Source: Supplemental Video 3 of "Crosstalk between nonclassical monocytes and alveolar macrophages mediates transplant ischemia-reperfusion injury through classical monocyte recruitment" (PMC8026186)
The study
The authors transplant left lungs between mice and study ischemia-reperfusion injury. They ask how donor nonclassical monocytes, which stay in the vessels of the donor lung, and other donor cells affect the arrival of the recipient's classical monocytes (CCR2+).

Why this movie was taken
It belongs to a pair (Videos 3 and 4) in which donors received intravenous liposomes before transplantation, either clodronate liposomes, to deplete nonclassical monocytes, or control PBS liposomes. The caption does not say which treatment this file shows; from the order it is probably the PBS control, but this is unsure. Intravital two-photon imaging of the grafted lung in an anaesthetised, ventilated mouse, single panel. Green: CCR2-GFP cells (classical monocytes). Red: blood vessels, labelled by injected tetramethylrhodamine dextran. Field about 512 × 512 µm (Nikon A1R-MP+, excitation 920 nm). 89 frames; frame interval and time after reperfusion are not stated for this file, and no clock or scale bar is visible.

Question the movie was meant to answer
Are CCR2-GFP cells present in the graft after reperfusion, and do their number, position or movement change over time?

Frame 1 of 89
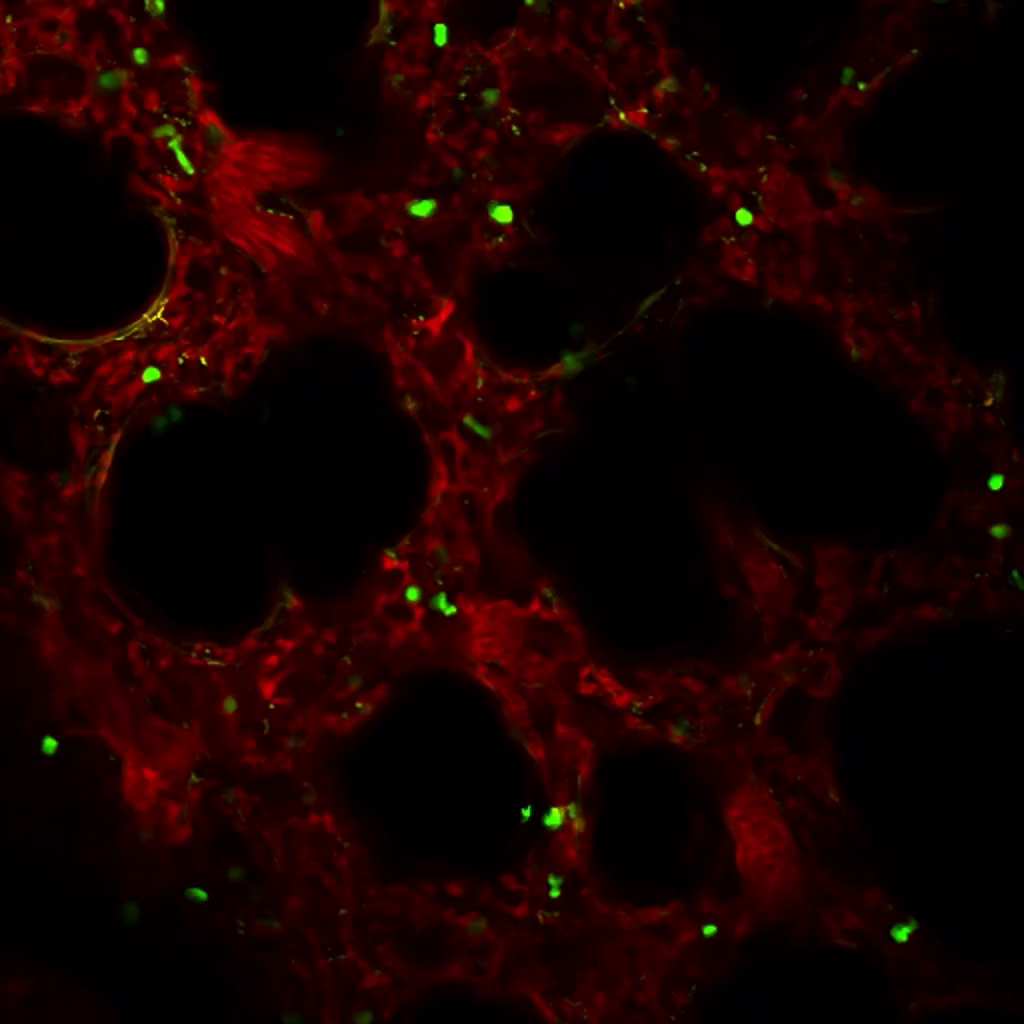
This is the living, ventilated lung graft, where air and blood are separated only by thin alveolar walls. The airspaces are the dark, rounded areas. The smaller ones fit single alveoli, but the large lobed ones reach well over 100 µm and are probably several alveoli opening onto a duct, since a mouse alveolus averages about 58 µm (PMC4348649). Around them, dextran-filled plasma outlines a dense capillary mesh that joins wider vessels. Streaks across some of these vessels probably are unlabelled red cells passing during the scan, which suggests the graft is perfused. The airspaces hold no obvious dextran, so there is no sign of gross plasma flooding at this plane. Thin fibres along alveolar rims, with signal in both channels, are probably autofluorescent elastin rather than cells.

Classical monocytes normally leave the bone marrow using CCR2 and circulate through the lung, where narrow capillaries slow them. After reperfusion, signals from donor cells could hold them there or draw them into tissue, and depleting donor nonclassical monocytes tests that.

CCR2-GFP cells are already present: roughly twenty bright ones, plus dimmer ones probably deeper or expressing less GFP. Most are compact, about one monocyte across, and sit singly or in small groups within the septa. A few are rod-shaped, perhaps squeezed along capillaries. One frame cannot show whether they are flowing, crawling or arrested, or whether any have left the vessels.

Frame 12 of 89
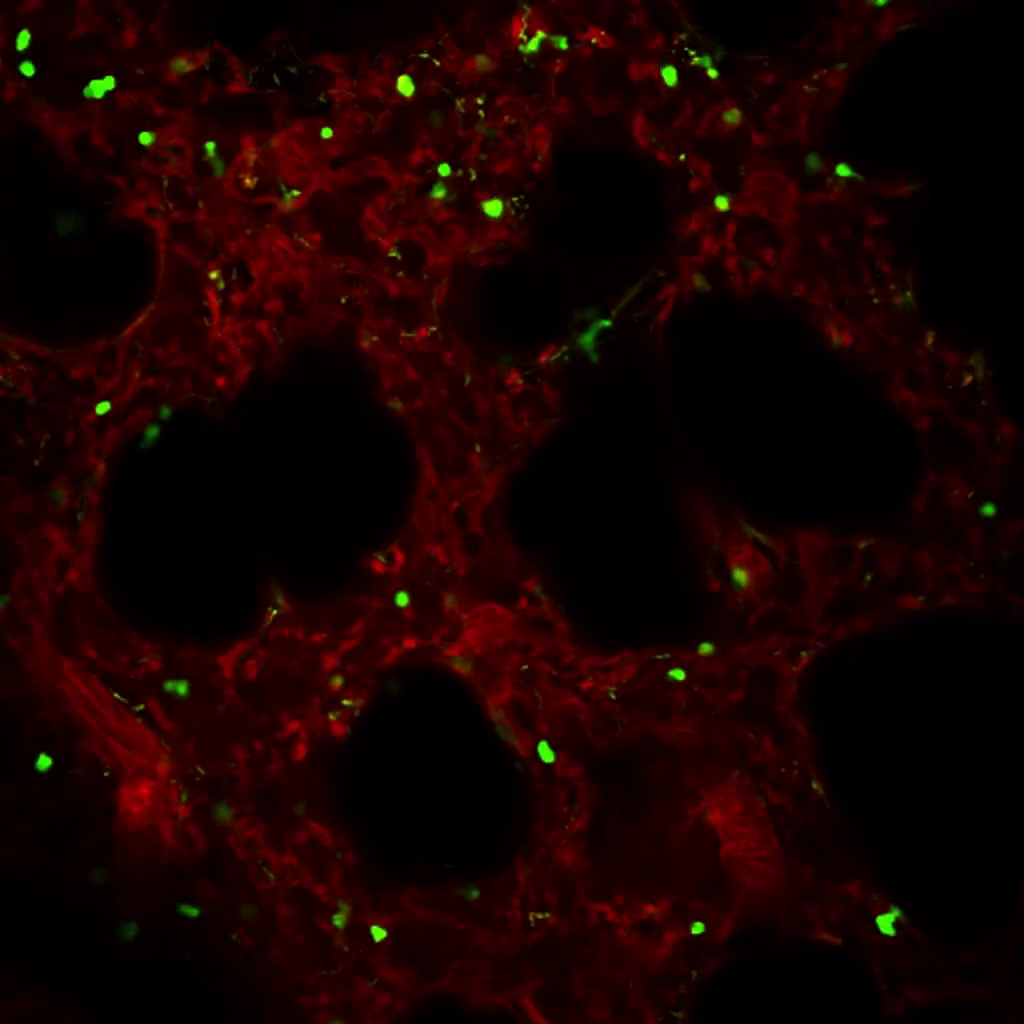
Classical monocytes in the graft now show a mix of behaviours. Some hold their place, such as the bright cell beside the small upper alveolus and the one low in the graft, probably arrested on endothelium or wedged in capillaries. Others creep: a compact cell near the large left alveolus shifts beyond the tissue's own drift, and another tracks along the lower alveolus's rim. Such slow, stepwise displacement suggests crawling, since free flow would carry cells out of the field between frames. The cluster between the two lower alveoli has already gone by frame 3, perhaps released into blood or out of the plane.

A dim cell on a thin septum becomes brighter and branched, as a spreading cell might, although a focus change could do this.

More cells appear in the upper left at frame 12, but there the streaked vessel and alveolar elastin also give way to capillary mesh. The plane has therefore shifted, so this rise cannot be read as recruitment. Airspaces still hold no obvious dextran.

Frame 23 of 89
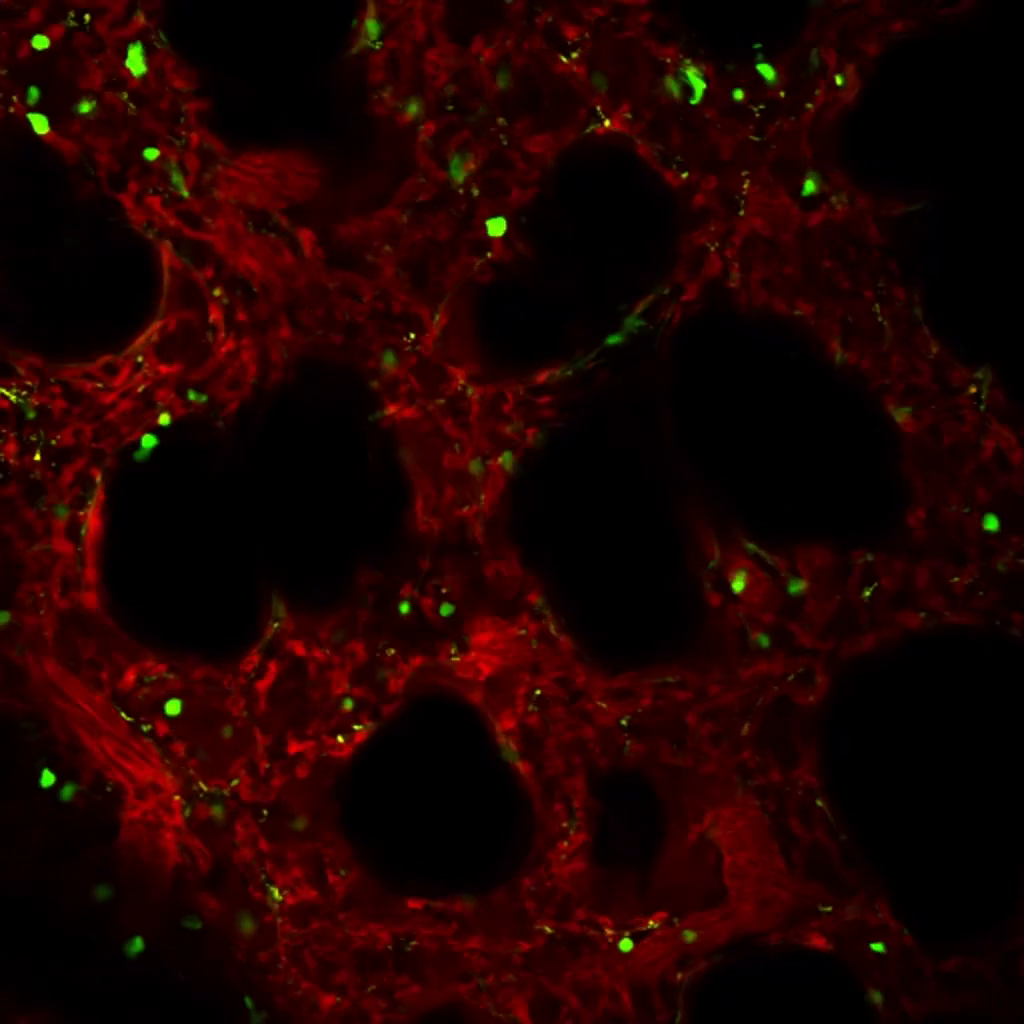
Classical monocytes in the graft now combine firm lodging, crawling and a small local gain. Some stay put: the bright cell beside the small upper alveolus and the one below the large left alveolus move only with the tissue, as expected of cells firmly adherent or lodged in capillaries. A cell at the top of the lower alveolus brightens around frame 17, then slides along the rim by about 30 µm while fading until frame 21. That steady path suggests crawling along a wall that curves out of the plane rather than release into flow. The cell on that alveolus's side rim is different: it is present at frame 18 and absent at 19, so it may have detached, though depth could hide it.

In the septum above the upper-left alveolus, bright monocytes appear at frames 14 and 19 and stay, after the streaked vessel and airspace there have returned to view. These look like local arrivals or crawlers that settle, whereas frame 12's extra cells came partly from a different plane. Across the rest of the graft numbers change little.

Below the left alveolus, two touching monocytes give way to one bright body by about frame 20. The septal cell loses its branched outline and lies slender along the wall, suggesting a crawling or patrolling shape. Airspaces still hold no obvious dextran.

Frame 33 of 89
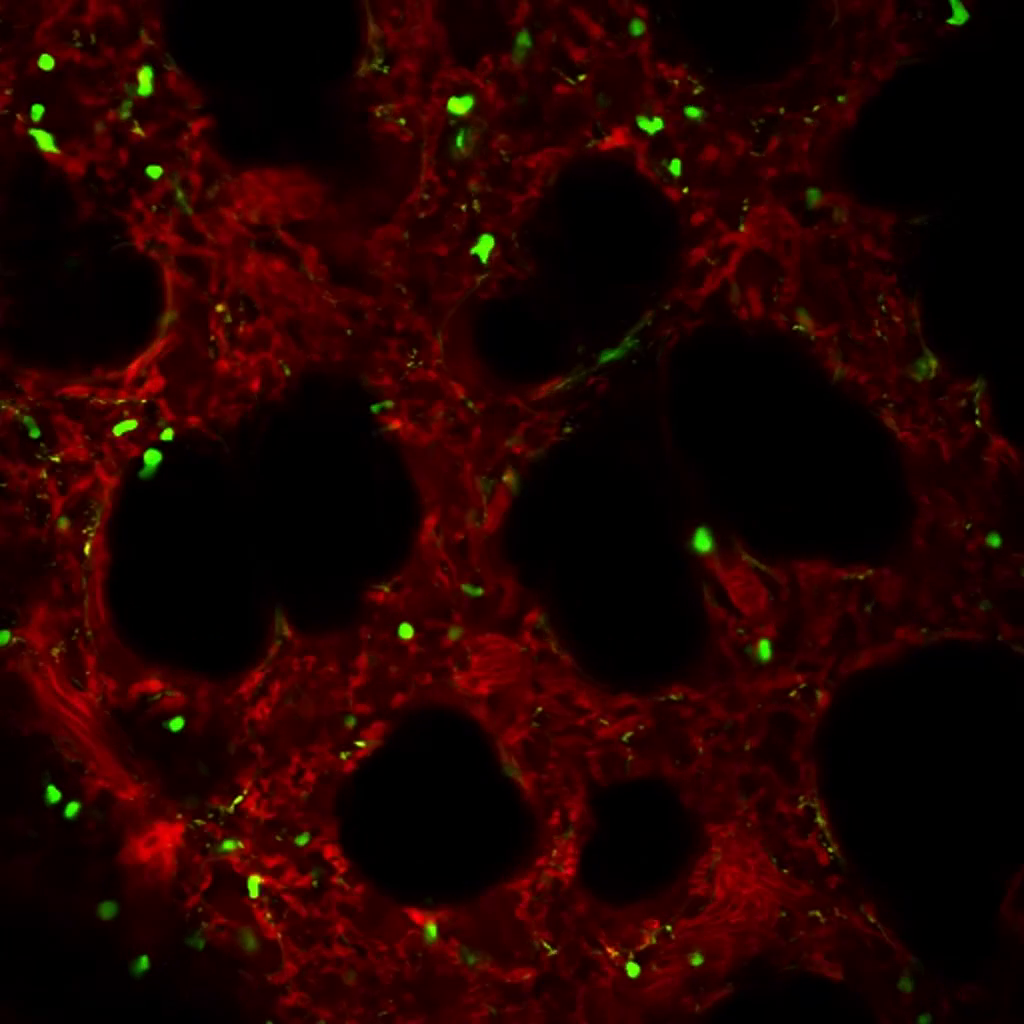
Some classical monocytes switch from holding still to crawling, while others stay lodged, and no large build-up is yet clear across the graft. The clearest traveller starts over a small dextran-filled vessel beside the central alveoli. By frame 26 it has elongated at the vessel's edge, and by frame 30 it is compact at the nearby septal tip, where it remains. It travels roughly 35 µm after allowing for tissue drift. It may have crawled through a connecting capillary or left the vessel; this single plane cannot tell which.

A second monocyte on the other side of the same vessel stretches into a rod about 25 µm long by frame 27, then moves down beside a stationary neighbour. By frames 31-32 the two share one outline, a meeting reached by crawling.

The bright monocyte beside the small upper alveolus, previously stationary, shifts less than a cell width and becomes lobed, as if repolarising on its substrate. A bright cell in the upper septum persists from frame 29, but it also flickers into view at frames 22 and 26, so it may have been just out of plane rather than newly arrived.

The pair on the left alveolus's rim fades and returns in place, and a cell below that alveolus also flickers. Depth changes therefore cause some apparent losses.

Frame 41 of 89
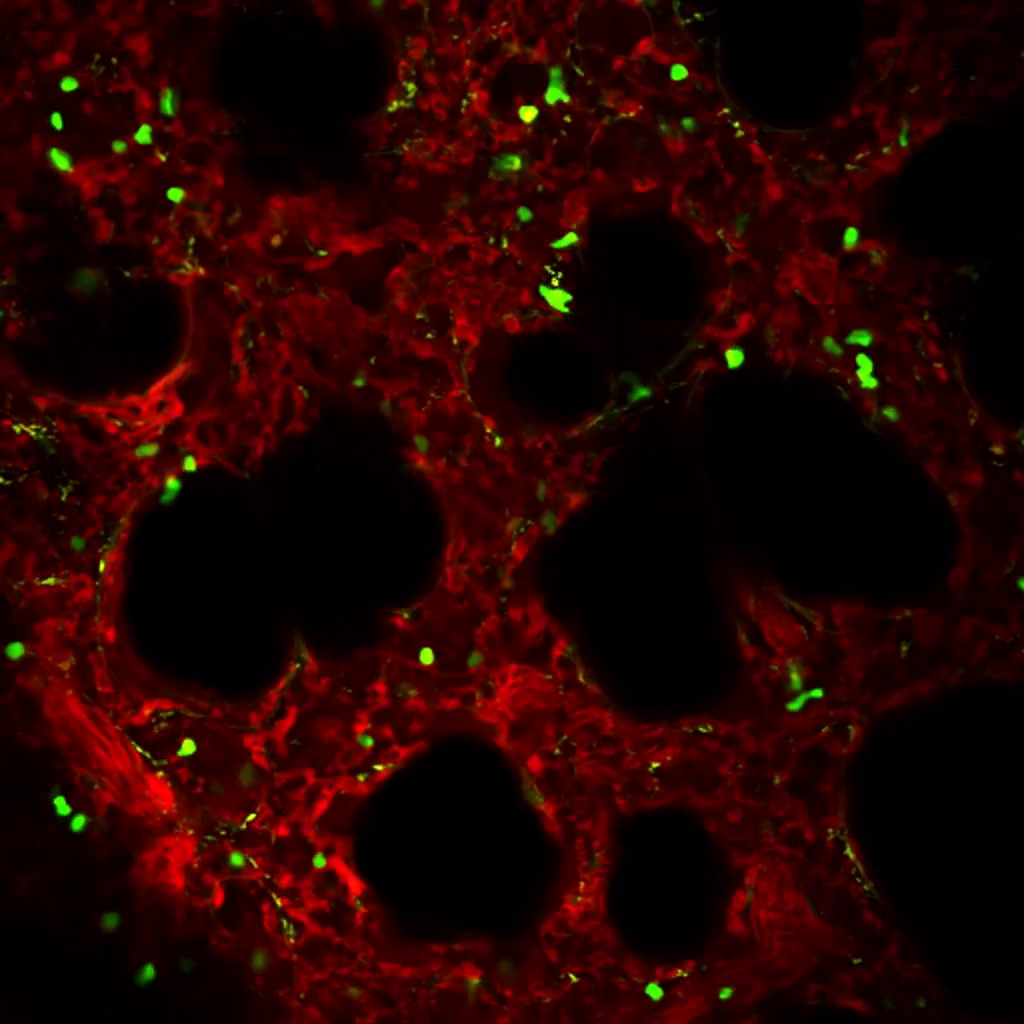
Classical monocytes are now gathering, most clearly at one site, and the number in view rises: tissue visible throughout holds roughly 19 bright cells at frames 34-36 and about 24 by frames 37-40. In the septum above the large right alveolus, only faint signal was visible at frame 33. Bright cells appear there from frame 34, form a tight group by frame 36 and persist. Another appears at the airspace margin at frame 34, dims, and settles at that alveolus's upper corner from frame 37. Because the group lasts while nearby landmarks stay recognisable, real local arrest is likelier than a focus change, perhaps from locally activated endothelium or chemokine. Smaller gains elsewhere may be partly due to depth.

The traveller's stop at the septal tip was only a pause. It starts back along the small vessel at frame 34, is slender by frame 37, and by frame 40 reaches the monocyte near the vessel's other end, where the two nearly merge with a branched outline. The route suggests crawling guided by the vessel, though this plane cannot say on which side of its wall.

The monocyte beside the small upper alveolus elongates and creeps about 20 µm, with a companion now close by. The left alveolus's rim group stays lodged, and airspaces still hold no obvious dextran.

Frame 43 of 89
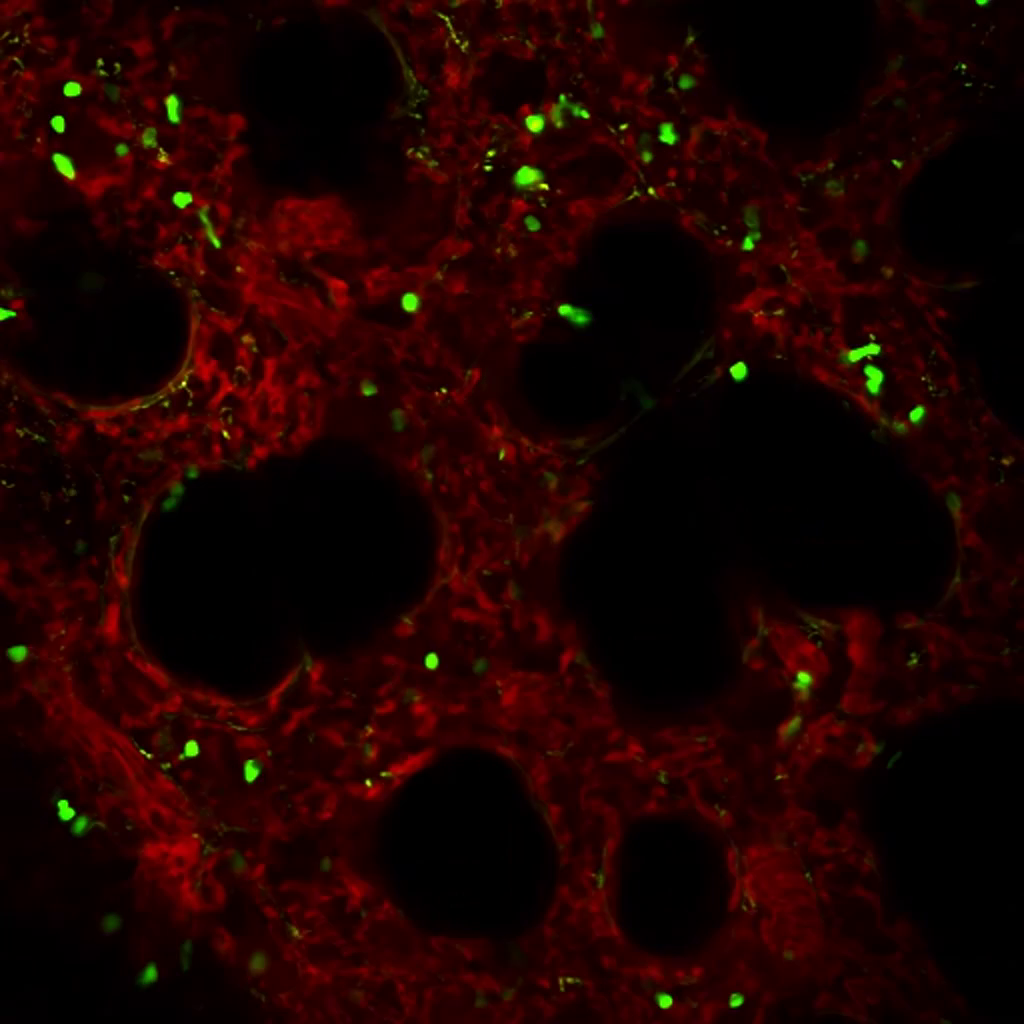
The traveller and the monocyte it met are separating again, so their contact was brief. The shared branched body gives way by frame 42 to a bright rod beside a fainter cell, and by frame 43 to a bright compact cell over the small vessel and a dim one about 25 µm away. I cannot tell which is the traveller, but both lie along its earlier route.

The group above the large right alveolus persists even as the focal plane changes at frame 43, which supports local arrest. One dim member brightens and shifts roughly 13 µm along the septum, so some cells there probably still crawl. The monocyte beside the small upper alveolus stays and becomes compact, then elongates, while its companion is lost.

Other gains and losses are unreliable: new bright cells appear as the left alveolus's rim group dims and rim elastin emerges. They do not show recruitment or release, and the airspaces still hold no obvious dextran.

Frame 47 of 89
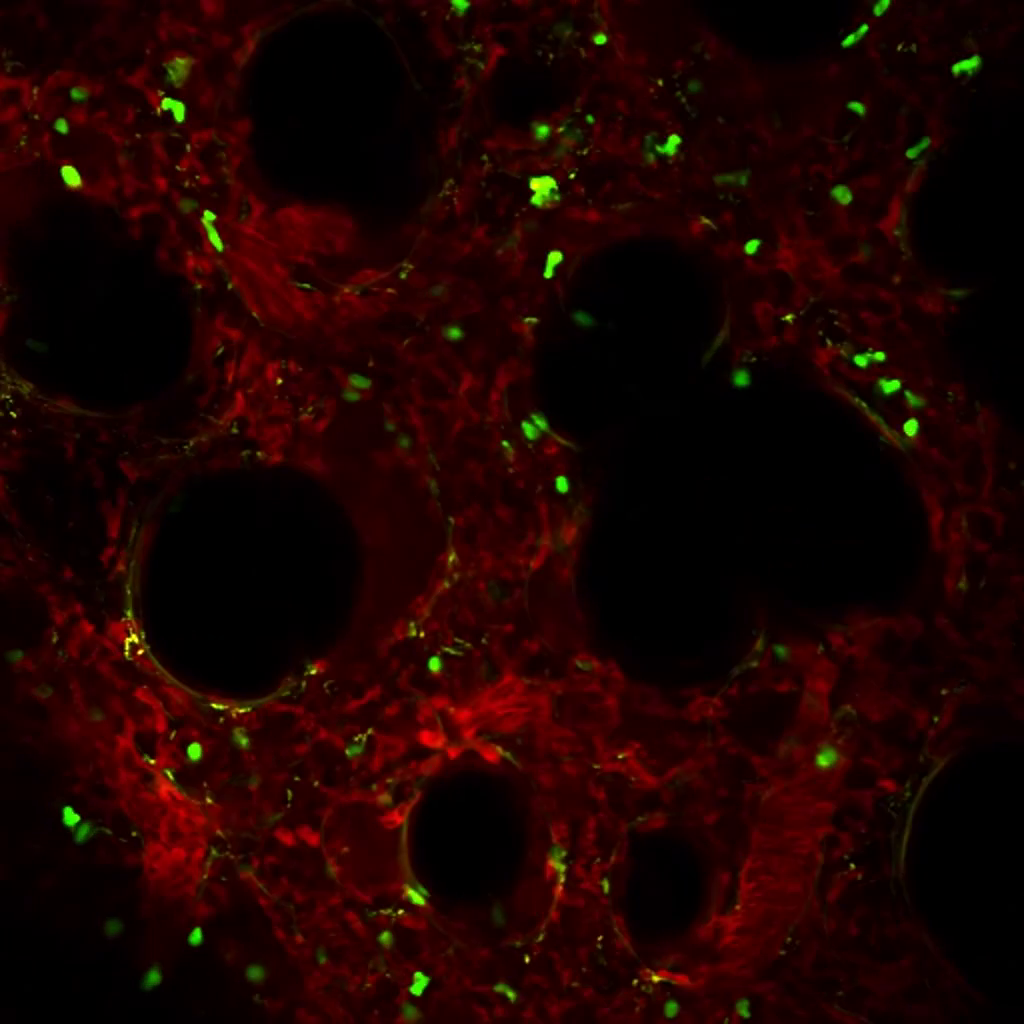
Some classical monocytes keep crawling through the septa while others stay lodged. The monocyte over the small vessel by the large right alveolus moves steadily back toward the septal tip, about 25 µm after allowing for drift, dimming as it goes. Another, elongated by frame 47, has crept roughly 30 µm up the septum beside the small upper alveolus since frame 44. The monocyte at that alveolus's edge dims almost in place, more like a depth change than departure.

Above the right alveolus, the group persists but loosens into a chain along the septum, so local retention still allows rearrangement.

From frame 45, dim dextran haze occupies part of the large left alveolus. Because rim elastin and streaked vessels emerge at the same time and the lower alveolus also narrows, this is probably out-of-focus wall; leakage cannot be excluded. The extra cells at the upper right also appear with newly exposed septa, so they do not establish recruitment.

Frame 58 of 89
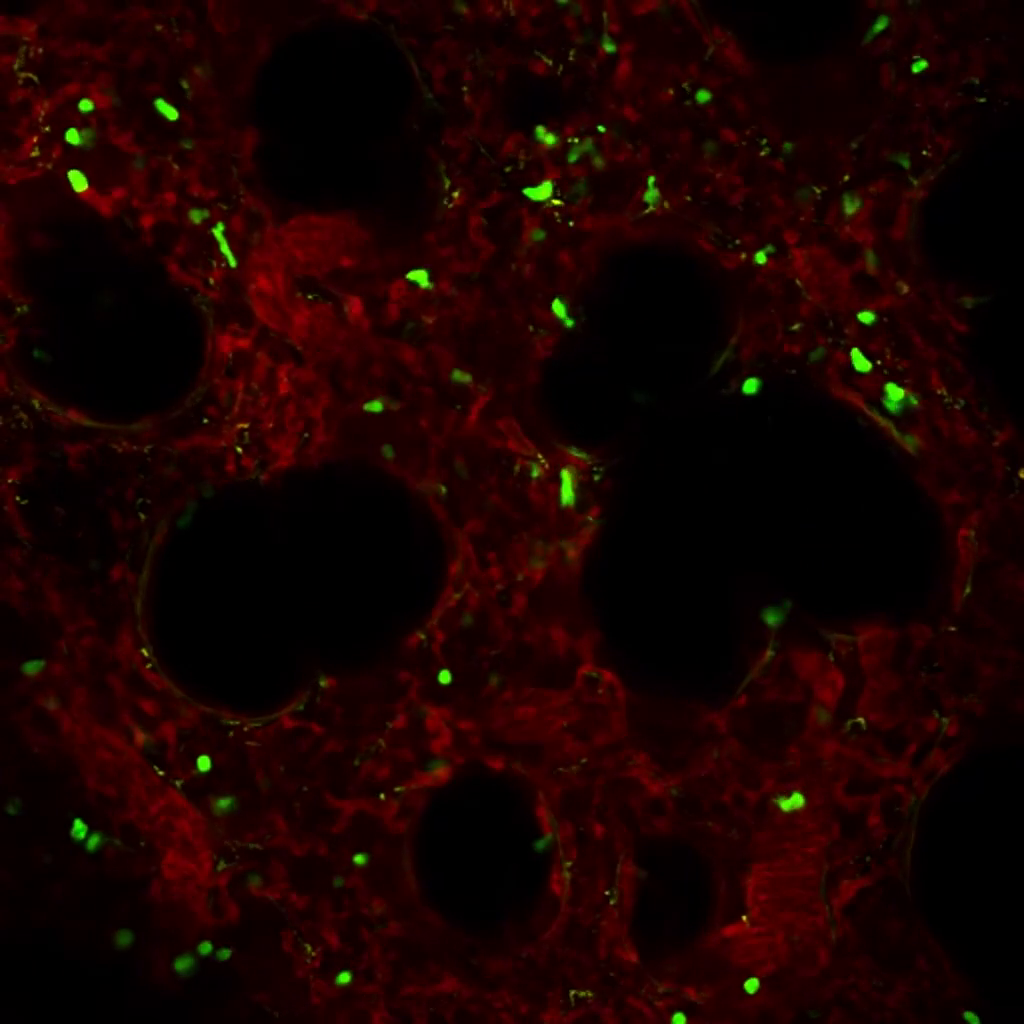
Classical monocytes in the graft continue to mix firm lodging with slow crawling, and numbers level off. The compact cell between the left and lower alveoli moves only with the tissue. The most active is the monocyte that had been climbing the septum: it follows the rim of the small upper alveolus for about 50 µm by frame 53 and is out of view by frame 55. A monocyte over the wide streaked vessel creeps roughly 25-30 µm along it, mostly after frame 53, and ends brighter. Passing blood would sweep a free cell away, so both are probably crawling on or beside a wall.

At the large right alveolus's near edge, one monocyte reaches a compact neighbour at frames 52-53, and their outlines fuse into a rod by frame 54 that holds through frame 58, so the rod is probably two cells in contact rather than one elongating. The dim monocyte at the small upper alveolus's edge brightens again from frame 55 and moves about 20 µm along the wall, showing that it had stayed and only left the plane. The group above the right alveolus persists but rearranges, partly up the septum.

The left alveolus's dextran haze vanishes, returns and clears again with the focal plane, favouring out-of-focus wall over leakage. Single-frame gains remain unreliable.

